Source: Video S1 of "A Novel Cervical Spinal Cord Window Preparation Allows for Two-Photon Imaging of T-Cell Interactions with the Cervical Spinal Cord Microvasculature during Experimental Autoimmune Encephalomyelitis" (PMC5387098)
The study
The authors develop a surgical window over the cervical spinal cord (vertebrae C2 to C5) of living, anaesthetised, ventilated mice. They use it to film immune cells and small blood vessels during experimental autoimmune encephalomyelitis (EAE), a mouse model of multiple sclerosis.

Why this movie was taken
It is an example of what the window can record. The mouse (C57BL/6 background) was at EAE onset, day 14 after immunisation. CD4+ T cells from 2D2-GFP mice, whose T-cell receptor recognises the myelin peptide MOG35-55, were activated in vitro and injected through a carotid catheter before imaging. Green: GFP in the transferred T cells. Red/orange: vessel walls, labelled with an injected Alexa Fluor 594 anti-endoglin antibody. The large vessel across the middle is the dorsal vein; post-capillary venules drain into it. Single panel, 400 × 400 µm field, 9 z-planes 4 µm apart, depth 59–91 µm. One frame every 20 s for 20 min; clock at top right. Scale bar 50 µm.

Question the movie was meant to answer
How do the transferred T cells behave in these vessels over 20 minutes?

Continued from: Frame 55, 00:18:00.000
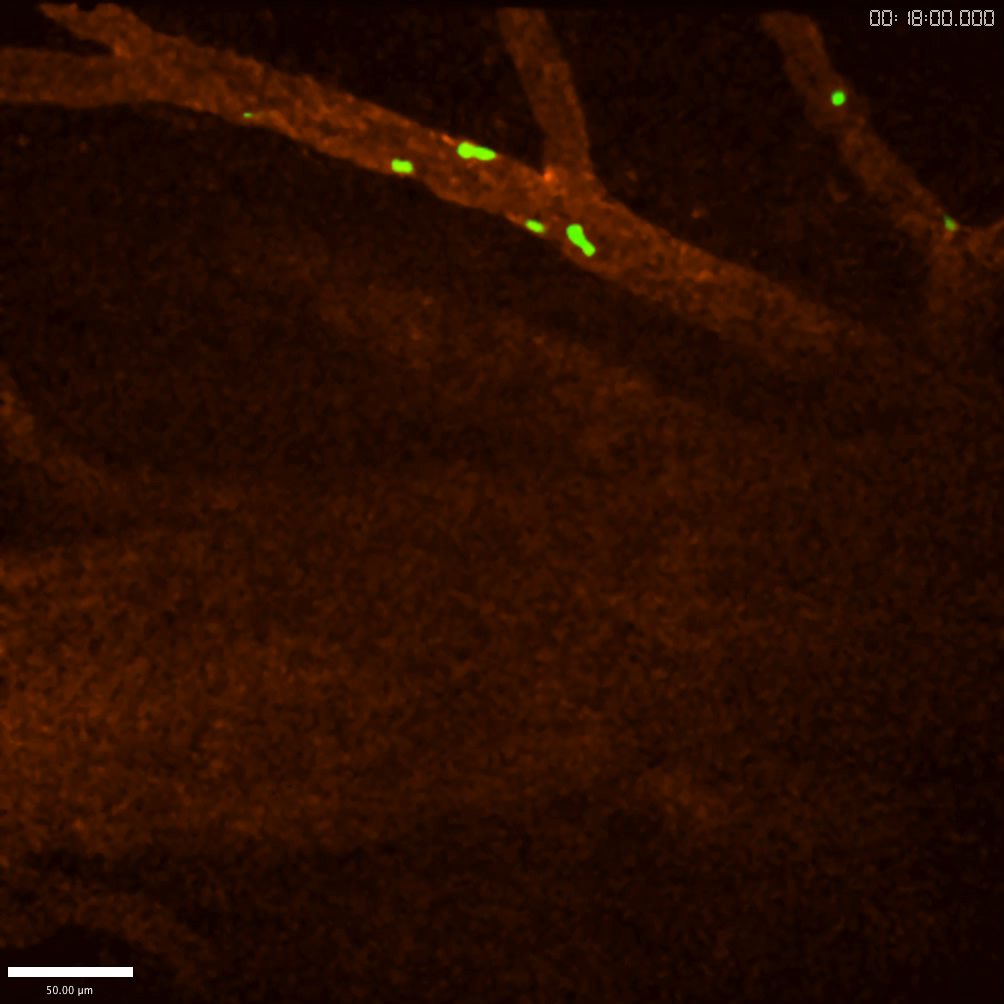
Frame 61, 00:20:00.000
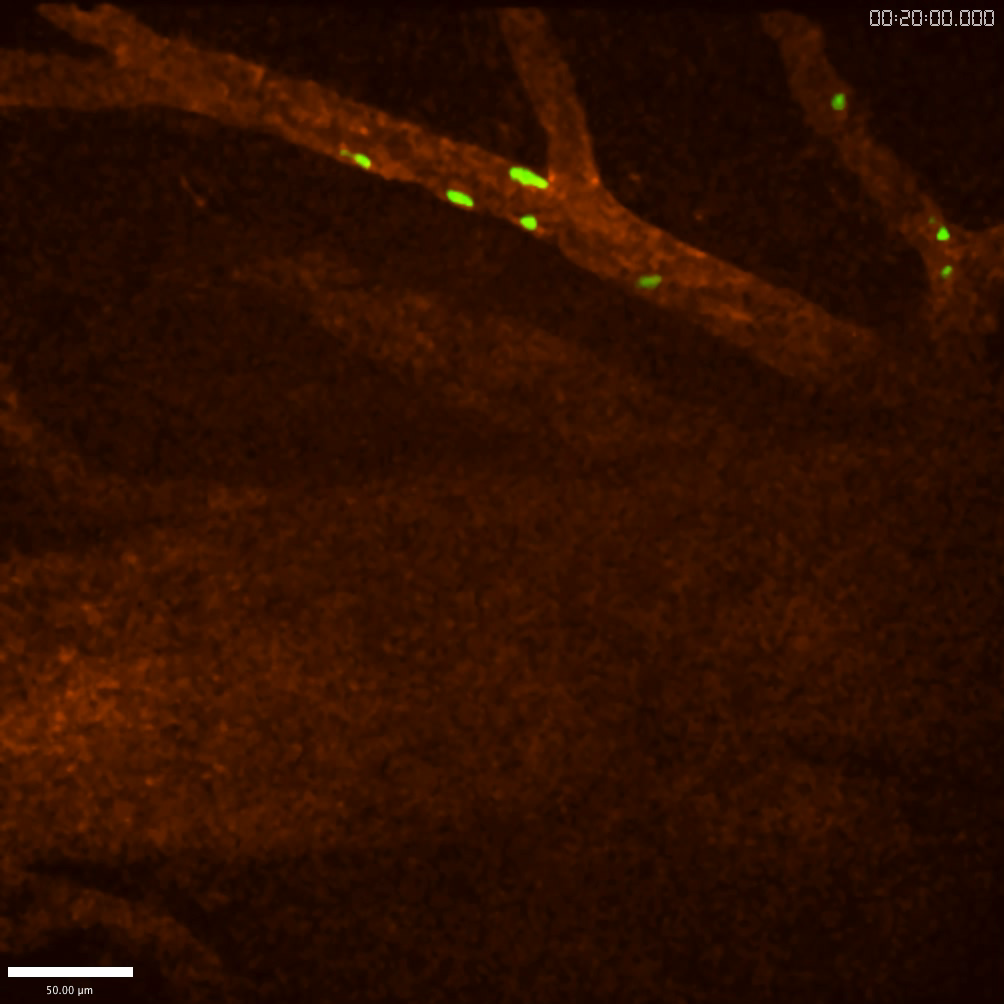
By the end of the movie the venules are still supporting both intraluminal crawling and arrest, and no T cell has clearly left a vessel. In the upper venule, four cells advance toward the dorsal vein at about 11, 12, 15 and 23 µm/min; the rearmost is fastest, covering about 46 µm. One neighbour on the wall opposite the branch mouth stays within about 5 µm, so cells sharing this flow still differ, probably in integrin adhesion. The long signal now reaching the branch mouth shortens, re-extends and travels as one body, favouring a single stretched cell.

In the right-hand tributary, the upper cell stays arrested. The cell at the junction stretches to about 12 µm up the other arm at 19:00-19:20, then shortens with its body still at the junction, as if probing upstream without committing. The lower signal returns at its old site by 18:40 and, allowing for tissue drift, has moved only about 2 µm since the start, so that cell probably never detached. Its near-disappearance with the junction cell at 19:40 again suggests focus. Vein endoglin remains diffuse, so the vein's lack of T cells is inconclusive. Crossing can be slow: in the study's Video S7, of what appear to be the same venules, T cells straddle the wall for many minutes, so a 20-minute recording can miss it.

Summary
Post-capillary venules and the dorsal vein carry blood from the cord while their endothelium captures activated T cells. In other work, T-cell α4 and LFA-1 integrins binding endothelial VCAM-1 and ICAM-1 support arrest, while ICAM-1 and ICAM-2 support crawling (PMC8121105, PMC3560242); none was imaged here. From 00:00 to 05:20, 2D2 T cells divide into arrested and crawling cells. Most venular crawlers move toward the vein at about 7–26 µm/min, far slower than rolling, but a minority go upstream: one in the upper venule until about 04:40, then back, and one in the middle venule for about 18 µm by 08:00. One vein T cell crawls back and forth, pausing from about 08:00 to 13:20. Arrest is reversible: a branch-mouth cell settles after 14:20 and resumes by 15:40. In the middle venule, a large signal stays near one anchor until about 15:20, repeatedly reshaping and separating, which favours two cells in contact. By 20:00 four cells advance in the upper venule while a neighbour is held. Vein and middle-venule endoglin fades late, probably from a focus shift, so T cells lost there need not have detached.

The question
The T cells mostly adhere to the vessel wall, some crawling and others staying arrested, and individual cells switch between these states and can reverse direction. The movie answers the question partly. Crawling and arrest are clear in the upper venule and right-hand tributary, where endoglin stays visible: compare 05:20, 10:40, 15:20 and 20:00. One tributary cell holds its place to within about 2 µm, allowing for tissue drift, while upper-venule cells progress toward the dorsal vein. No T cell clearly leaves a vessel: even the large middle-venule signal reaches only about 3 µm beyond the endoglin edge, which blur could explain. Detachment remains unresolved, because planes appear merged, frames are 20 s apart and focus changes. Late behaviour in the vein cannot be judged.

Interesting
The large middle-venule signal may mark an exit site. In the study's Video S7, whose vessels align closely with these, T cells sit across the wall within about 10 µm of this anchor, over half their visible area outside, beside a similar small neighbour. The order of the two recordings is unknown, and the same cells need not be involved; confidence is moderate. One continuous three-dimensional recording with a basement-membrane label would test whether the anchored cells go on to cross.

One vein T cell travels about 28 µm one way from 03:20 to 08:00 and 20 µm back from 13:20 to 15:20. Unless flow reversed, one leg ran upstream. Elsewhere CD4+ T cells crawl preferentially against flow (PMC3560242), yet most venular crawlers here follow the expected drainage. Tracking red-cell flow, and blocking ICAM-1 and ICAM-2, would show what sets direction.

T cells slow or stop around the upper venule's branch mouth (creeping about 2.5 µm/min until 04:20; then 14:20–15:40), and one stays held opposite from about 13:40. Disturbed flow or locally dense adhesion molecules could create a retention site; confidence is low. Mapping stops across many venules with VCAM-1/ICAM-1 labelling would test this.

